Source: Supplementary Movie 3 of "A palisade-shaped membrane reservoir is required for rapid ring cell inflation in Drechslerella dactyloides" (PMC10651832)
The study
D. dactyloides is a carnivorous fungus that makes ring-shaped traps on its hyphae to catch nematodes. Each trap has three curved ring cells around an open lumen and two stalk cells joining it to a hypha. The authors study how the traps form, mature and respond to stimulation, using light and electron microscopy, inhibitors and gene deletions.

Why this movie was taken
It is part of the basic description of the trap, before any mutant is introduced. It is a single-panel transmitted-light view of several traps among hyphae, apparently wild type (strain 29). No fluorescent marker is mentioned, so colours are not reporters. In the paper, traps are stimulated either by a passing nematode or by water at 55 °C; which was used here, and when, is not stated for this movie. No clock or scale bar is visible in the frames supplied, and the frame interval and playback speed are not given.

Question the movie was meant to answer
Do the ring cells change in shape or size during the recording, and if so how, how fast, and is it the same in each cell and trap?

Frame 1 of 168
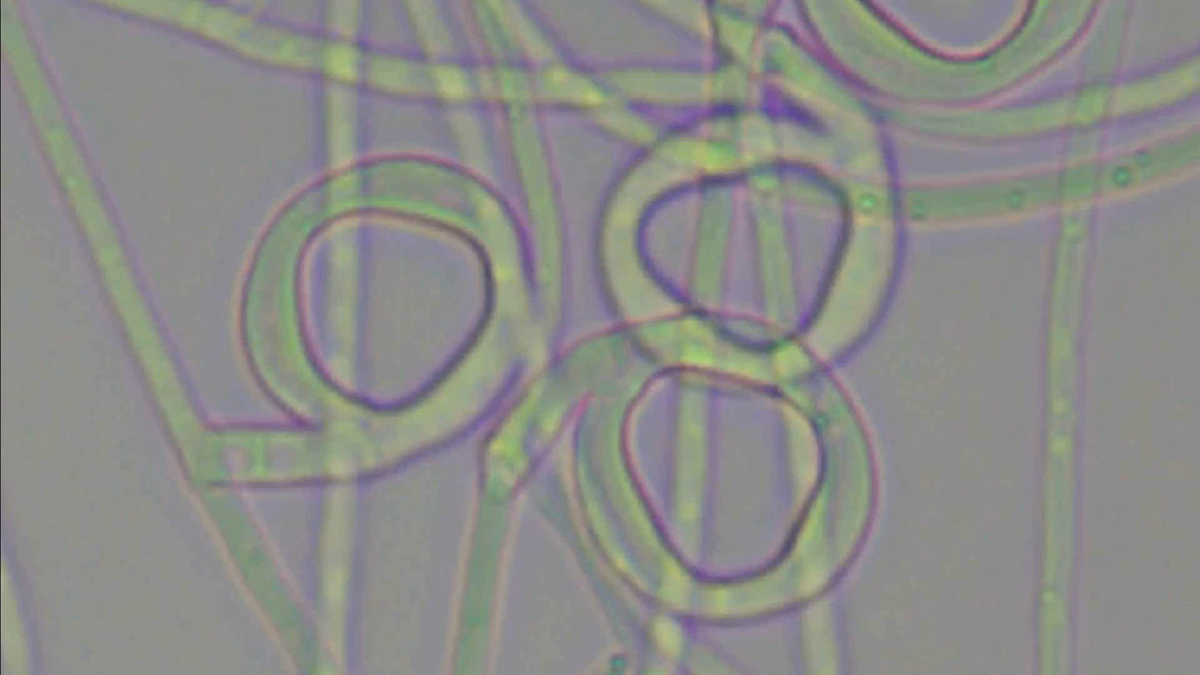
*Drechslerella dactyloides* has set constricting rings along its hyphae, each a snare of three curved ring cells held out on a short two-celled stalk. In earlier work on such fungi, a nematode's touch or heat makes the ring cells swell inward within about a tenth of a second, roughly tripling in volume and gripping the worm. Calcium and G-protein signalling are implicated in triggering this. Rapid water entry is thought to drive the swelling, while the lumen-facing wall gives way and membrane stored beneath it supplies new surface. The movie tests whether each cell swells, how quickly, and whether cells and traps fire together.

All the traps in view are open and unfired. Their ring cells are slender, only modestly wider than the nearby hyphae, and they enclose broad lumens through which underlying hyphae can be seen. Three traps are visible almost whole and a fourth only in part; the leftmost shows its stalk joining the parent hypha. The lumens are rounded triangles, probably reflecting the three-cell construction, although the septa between ring cells are not clearly resolved. No nematode is visible, and a single frame cannot show whether heat has already been applied.

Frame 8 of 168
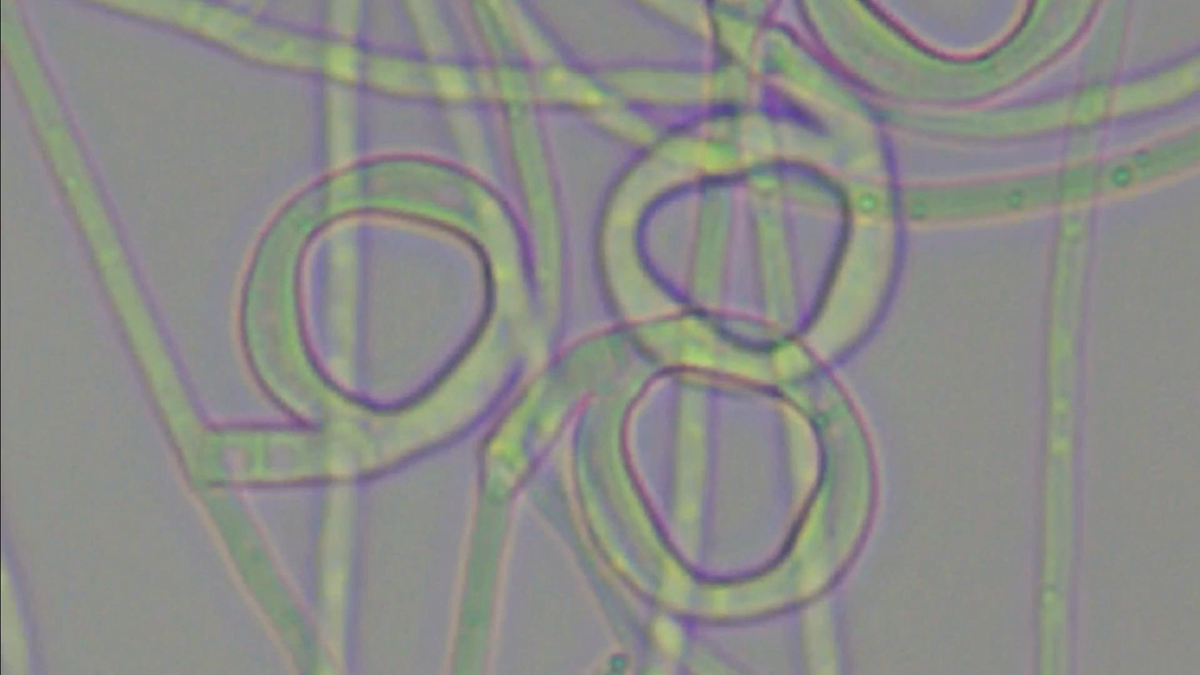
The ring cells stay at rest: in every trap in view, the lumen outline and the thickness of the surrounding cells match the first frame, with no early bulge on any lumen-facing wall. Neighbouring hyphae also hold their width and position, so neither the traps nor the mycelium shows a visible swelling or shrinking response to heat or a change in the medium.

This gives a stable baseline for judging each cell later. An unfired ring cell probably holds its shape because its wall balances its turgor, so no net water enters. Triggering would have to upset that balance, by loosening the inner wall, admitting water faster, or both. The stillness cannot tell whether the stimulus has yet to arrive or has arrived without reaching threshold, and with the frame interval unknown, it does not show how long the resting state lasts.

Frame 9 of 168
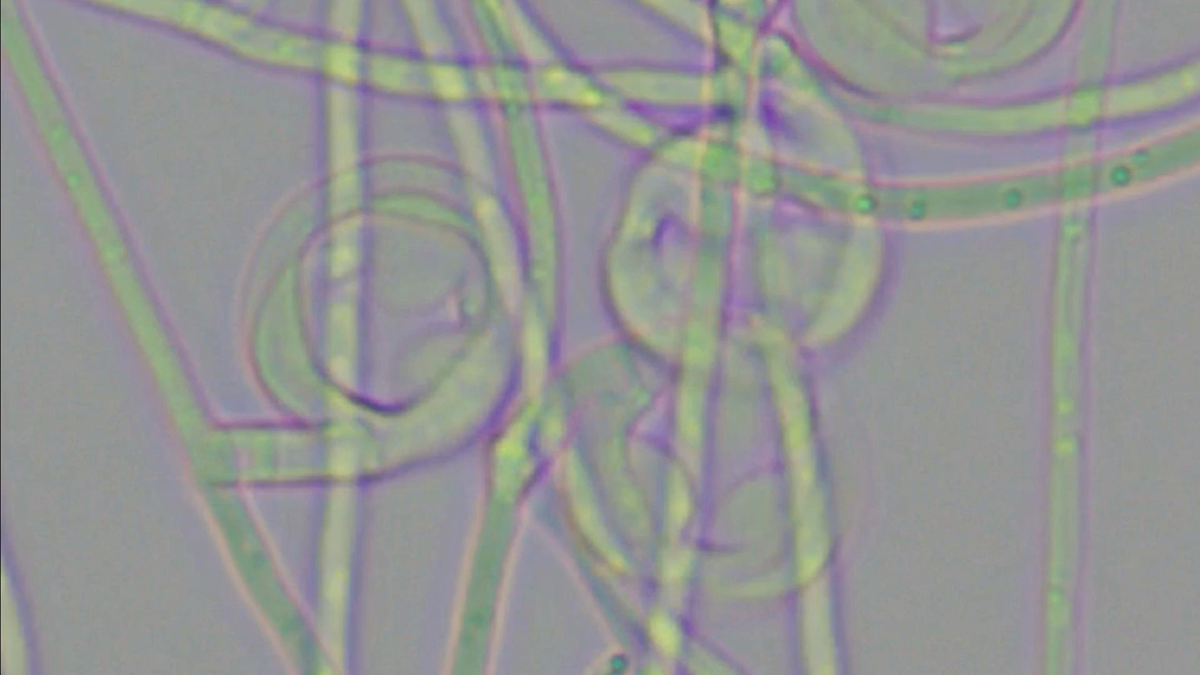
The ring cells are firing: within this single interval every trap in view gains inflated outlines, and the middle trap's lumen is already reduced to small clefts. In that trap the lumen-facing sides cross the opening while the outer contour draws slightly inward, so expansion is strongly directional, as expected if the inner wall yields while the outer wall holds. The inflating rings also pull on what holds them: the leftmost trap's parent hypha bends toward its ring at the stalk by about a third of the hypha's width. Stalk and hyphae do not swell, so this is a ring-cell response.

Near-simultaneous firing with no nematode visible points to a shared stimulus. The whole field brightens and a separate hypha at its edge shifts sideways in the same step, which would fit liquid reaching the mycelium, probably hot water; 55 °C water is used to fire these traps in other work (PMC9769606). Because everything brightened, the cells' paleness cannot be read as diluted contents.

The leftmost trap shows open and closed outlines together, probably because one image caught the movement or the video mixed two states. No intermediate is cleanly resolved, so the firing order remains unknown.

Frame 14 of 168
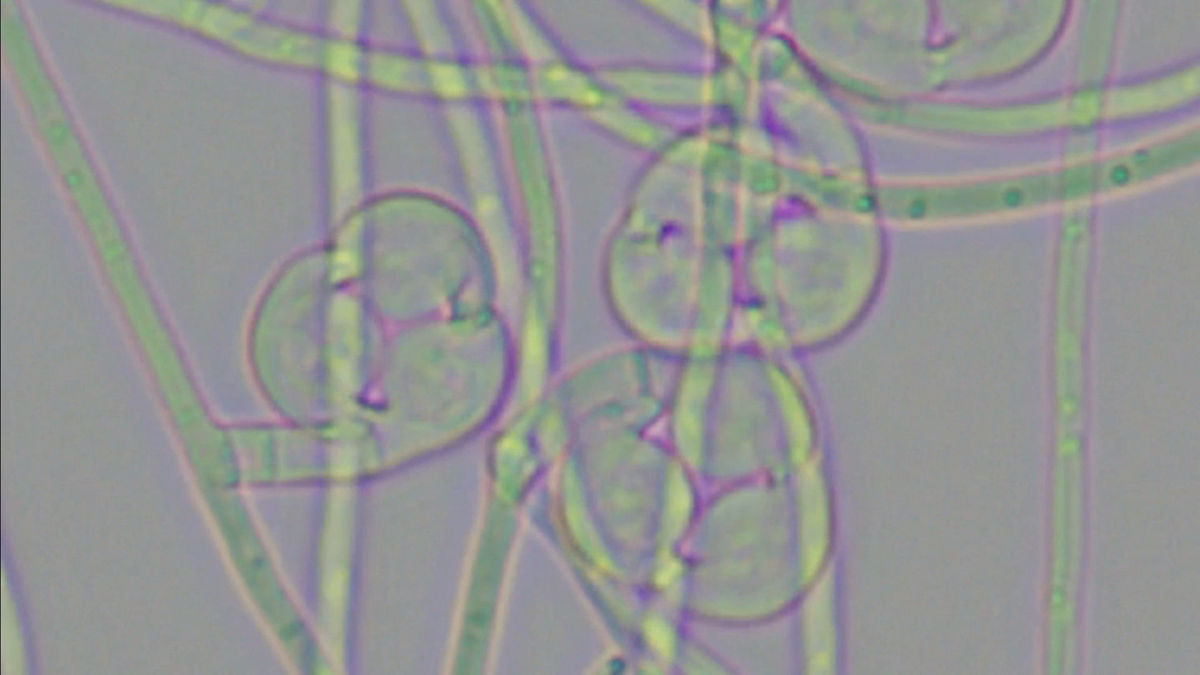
The ring cells have now closed every lumen in view: in the three traps seen almost whole, three swollen lobes press together, leaving only a branching seam and tiny gaps. The short septa between ring cells seem to stay narrow while the walls on either side bulge, probably acting as anchors that give each cell its lobed shape. With no worm in the lumen, neighbouring cells stop against each other. Stalks and hyphae keep their width, so the response remains confined to ring cells.

Closure also makes each ring more compact. The leftmost ring's far side now lies inside its former outer edge, and the middle trap's outline encloses about a fifth less area than when open. The cells have probably shortened along the ring as they widened, although tilting of the ring could contribute.

The old open outlines have vanished, which favours a double image over a ruptured wall remnant for the outlines seen before. The middle trap looked closed there while the leftmost and lower traps showed both states, hinting at slight staggering. This image follows a held one, which hides the true speed.

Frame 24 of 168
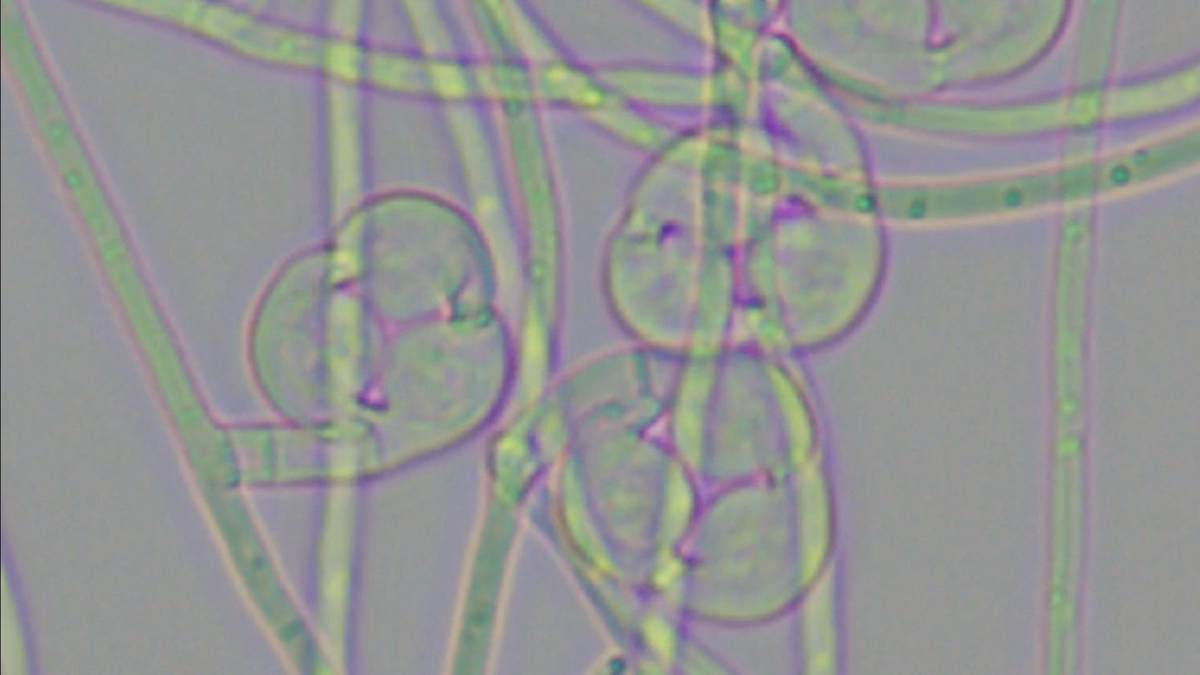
The ring cells hold their inflated state without visible change. In each trap, the lobes keep the same contours, seams and small residual gaps, so no cell swells further, shrinks back or bursts. If the stillness is real, the stretched wall, together with pressure from neighbouring lobes, may already balance most of the drive for water entry. The smooth, full outlines suggest that the membrane still retains the cell contents, since a leaking cell would be expected to slacken. The leftmost trap's stalk cells, with their cross-walls visible, stay narrow beside the swollen ring.

Droplets in the neighbouring hyphae also keep their exact positions, so there is no visible cytoplasmic streaming. That could reflect a very short interval, heat-stalled cytoplasm or another held image, so this stillness is only weak evidence that inflation is over or that closure lasts.

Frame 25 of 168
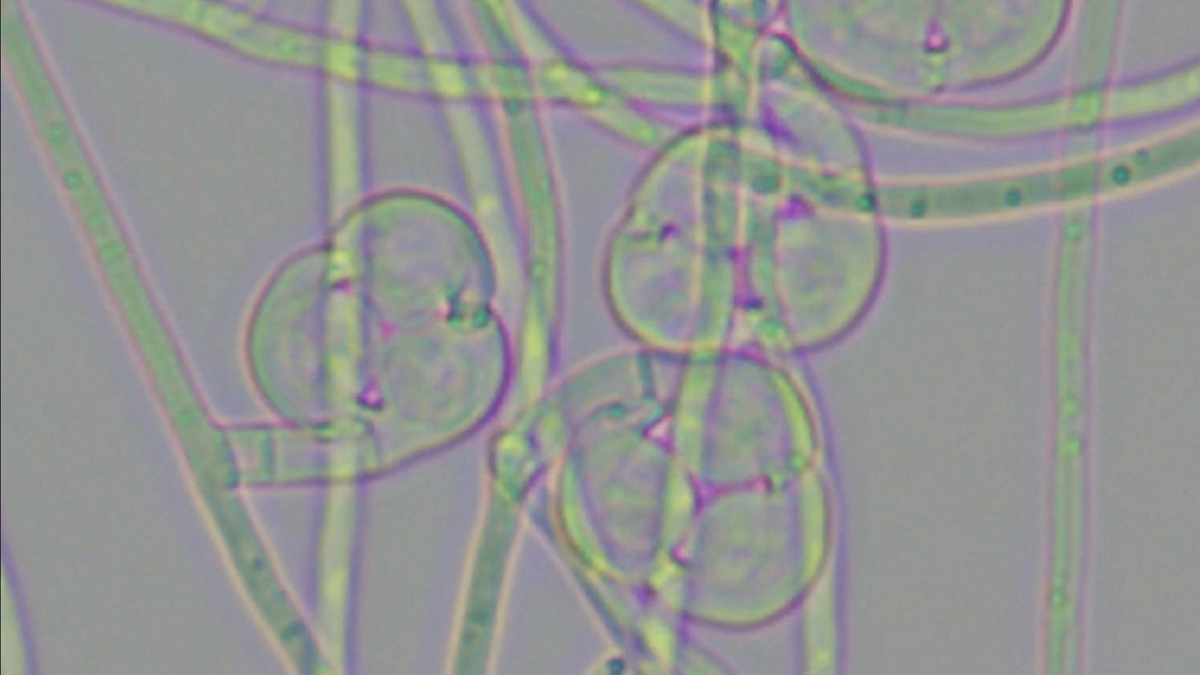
The ring cells settle against each other, closing some of the gaps left in the lumens. In the leftmost trap, the seam between lobes fades toward the centre, and the residual gaps also narrow in the lower trap and in the visible part of the fourth. The septa shift slightly, and differently from place to place. In the lower trap, the cells away from the parent hypha move outward together with the septum between them, and the notch at that septum becomes clearer.

The traps' outlines do not measurably enlarge in this step, so it shows rearrangement and tighter contact rather than clear further swelling. A little more water entry could still be filling the lumen without moving the outer wall. Lobes pushing on one another, or stalk and ring relaxing after the abrupt closure, would also shift the septa. Droplets in a neighbouring hypha stay in place, so drift of the whole field does not explain it.

Ring closure thus has a large fast step followed by slower adjustment, whose true rate remains unknown.

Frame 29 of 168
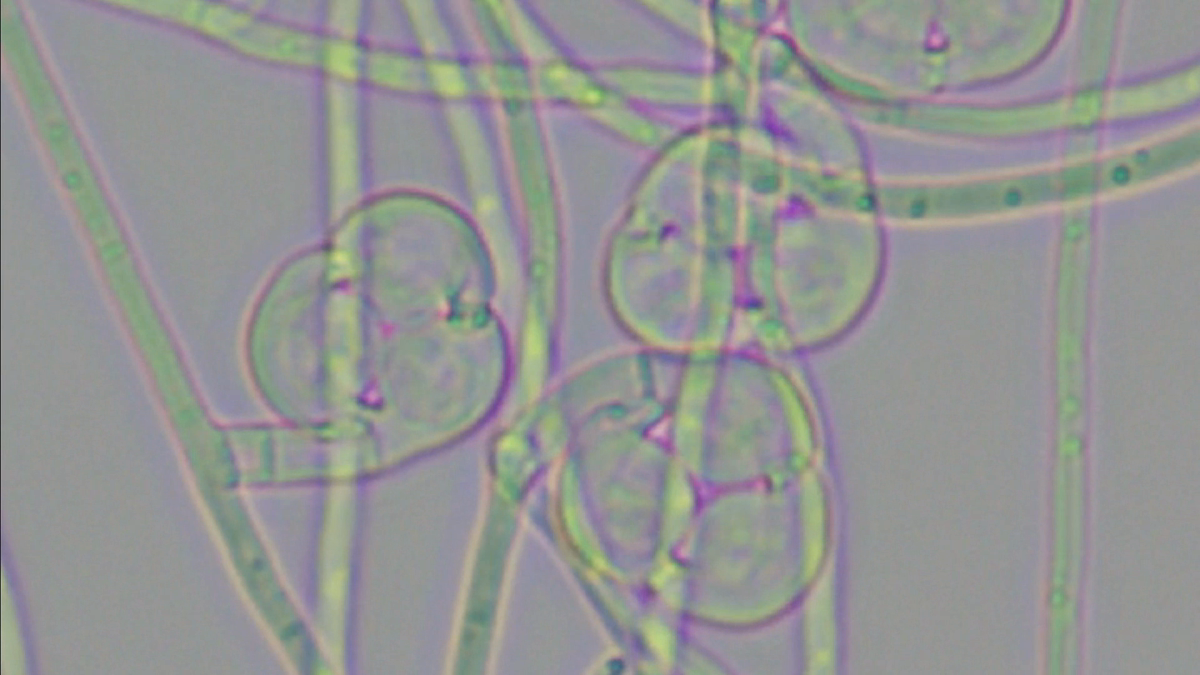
The ring cells keep their swollen shape, with no visible change in any trap: lobe contours, the notches at the septa and the small gaps left between neighbouring cells all match the previous frame. No lobe slackens or bursts, and the stalk cells and hyphae stay narrow.

This adds little about the slow settling seen in the previous step. The droplets in the hyphae and even the faint texture inside the ring cells are also unchanged, so this is probably one held image rather than a true pause, and it cannot show whether water entry has stopped. Faint rounded outlines inside the leftmost trap's lobes could be vacuoles or out-of-focus bulging wall; unlabelled light cannot separate these.

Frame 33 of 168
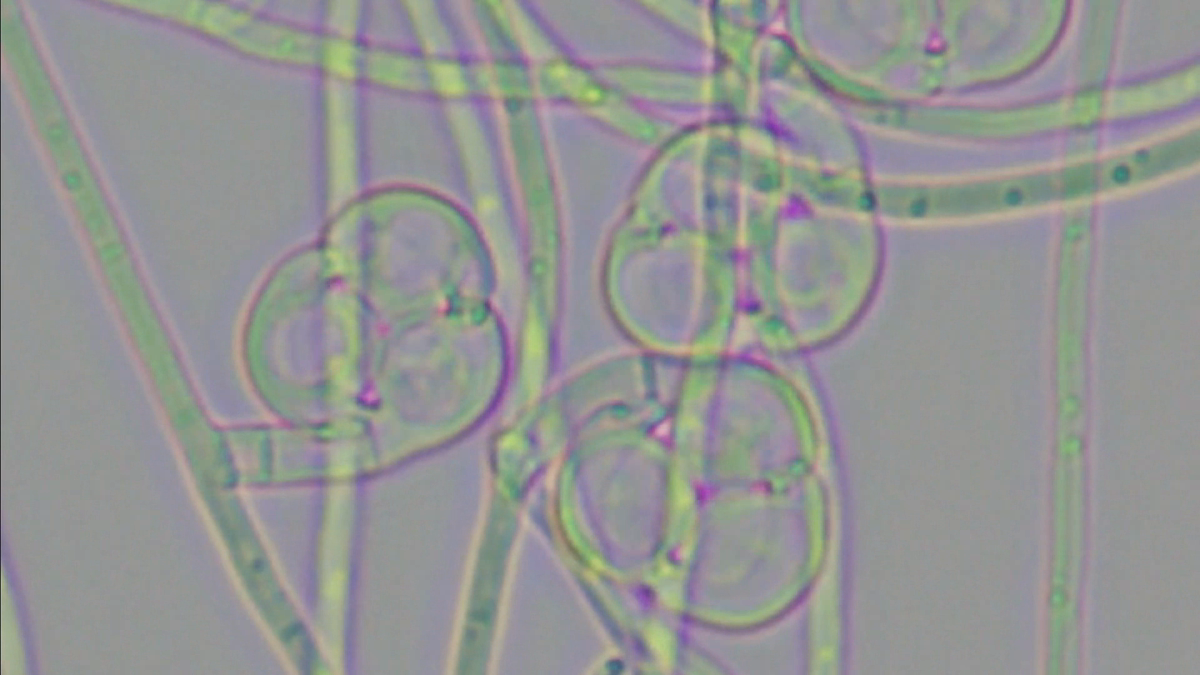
The ring cells have swollen measurably, though only a little. The leftmost trap's outline encloses about 2% more area and the middle trap's about 1% more; the lower trap's outline mainly shifts. The gap between the lower trap's two lobes away from the parent hypha has narrowed to a thin seam. Meanwhile the leftmost parent hypha, bent at firing, is easing back and the trap moves with it, so part of the outer edge's displacement is movement rather than growth. The hypha beside the lower trap is nudged aside. Hyphae keep their width and droplets in the hypha crossing the middle trap stay put, which rules out field drift.

Smooth rounded outlines have also become clear inside several cells, notably in the leftmost and middle traps and the lower trap's cell lying along its stalk. They are probably vacuoles enlarging or merging, with cytoplasm pushed to the edge. In other work on this species, uninflated ring cells hold small vacuoles, and one large vacuole develops within about 2.5 s of inflation (PMC9769606). A bulging wall coming into focus could look similar, and no membrane marker separates the two here.

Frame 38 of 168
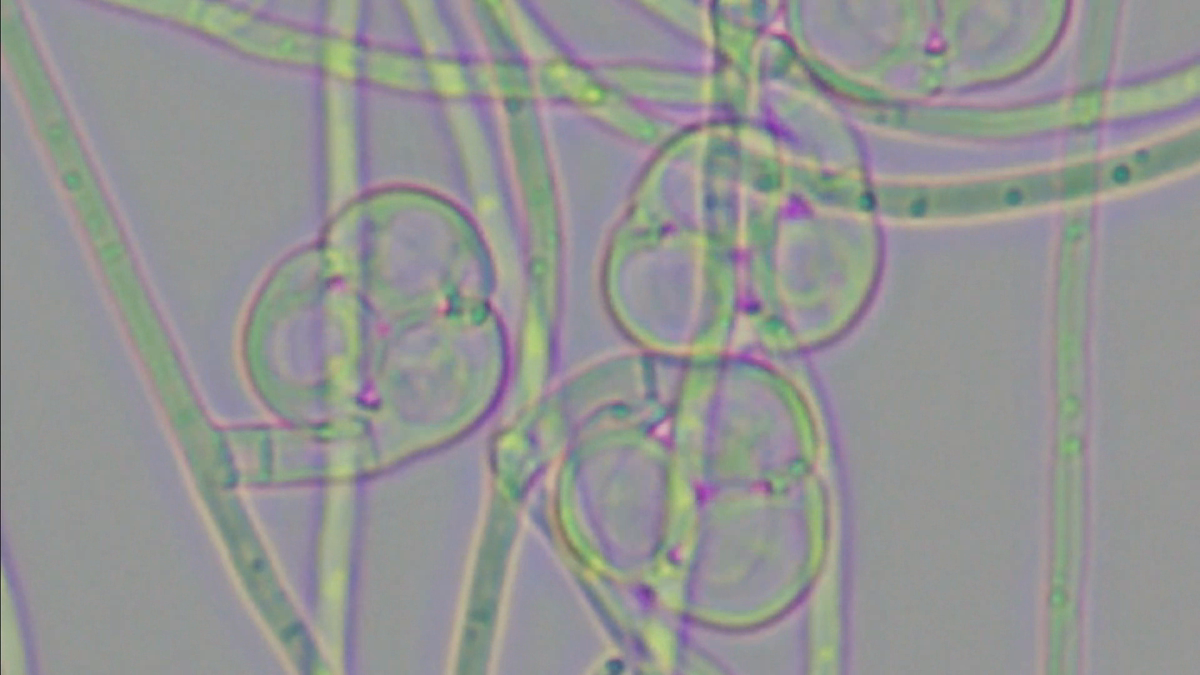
The ring cells remain inflated, with no visible change in any trap. Lobe outlines, septal notches, the thin seams between neighbours and the rounded outlines inside the cells all match the previous frame. No cell slackens or bursts, and the stalk cells and hyphae stay narrow.

The hyphal droplets and the fine texture inside the ring cells are also unchanged, so this is probably another held image. It therefore cannot show that water entry has stopped, and it neither supports nor weakens the slow swelling seen in the last step. The internal outlines likewise give no sign of vacuoles growing or merging. If the recording advances in such holds, the fast closure was sampled at only a few real moments, so its speed and the firing order of cells within a ring remain unresolved.

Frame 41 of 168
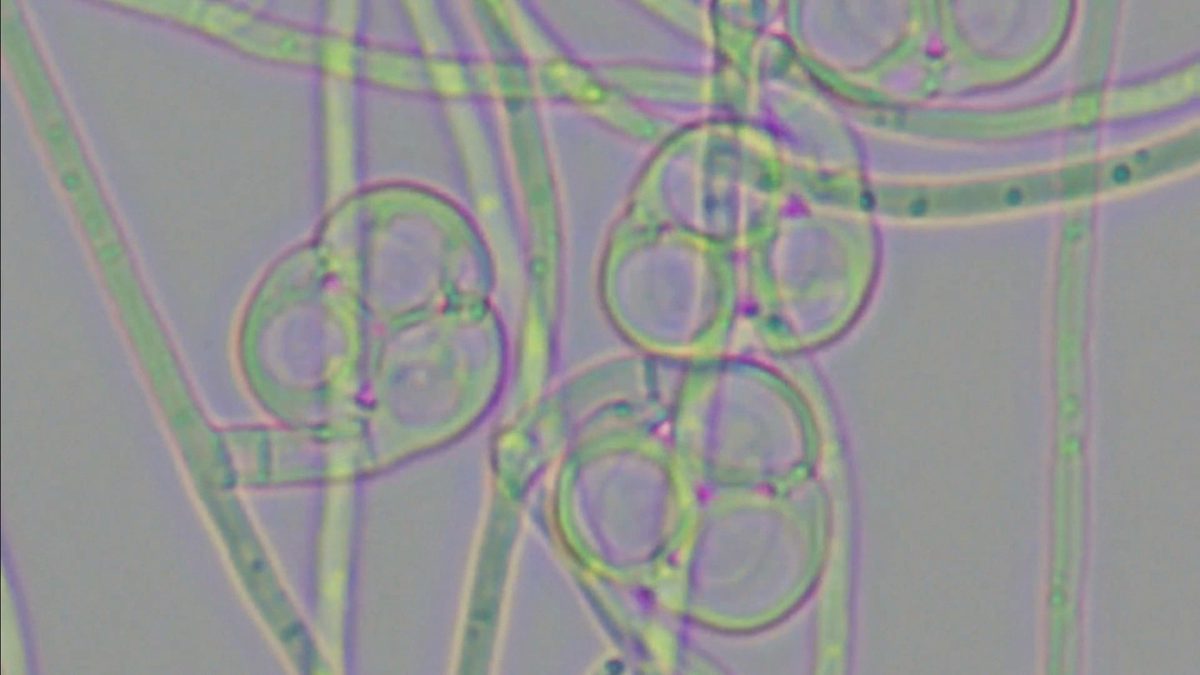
The ring cells are reorganising inside while they swell a little more. In all four traps, one large, smooth-edged clear compartment now stands out in most ring cells, ringed by denser material. It is sharpest in the middle trap's cells and in the lower trap's cell lying along its stalk. In the lower trap's cell next to the middle trap, granular material that lay across the interior has largely cleared.

These are probably large vacuoles forming by fusion of smaller ones and taking up water, which presses the cytoplasm into a thin layer under the wall. That would let a cell fill a big volume without making much new cytoplasm. The leftmost trap's outline grows by about 2% and the others by under 1%, so slow swelling after fast closure continues. The bent parent hypha keeps easing back, and the hypha beside the lower trap is pushed further aside.

Hyphal droplets gain slightly in contrast, so a small focus change could sharpen the compartments too, but it would not clear one cell's granules. Since the compartments became clear only after closure, this movie does not show that vacuole growth drove it.

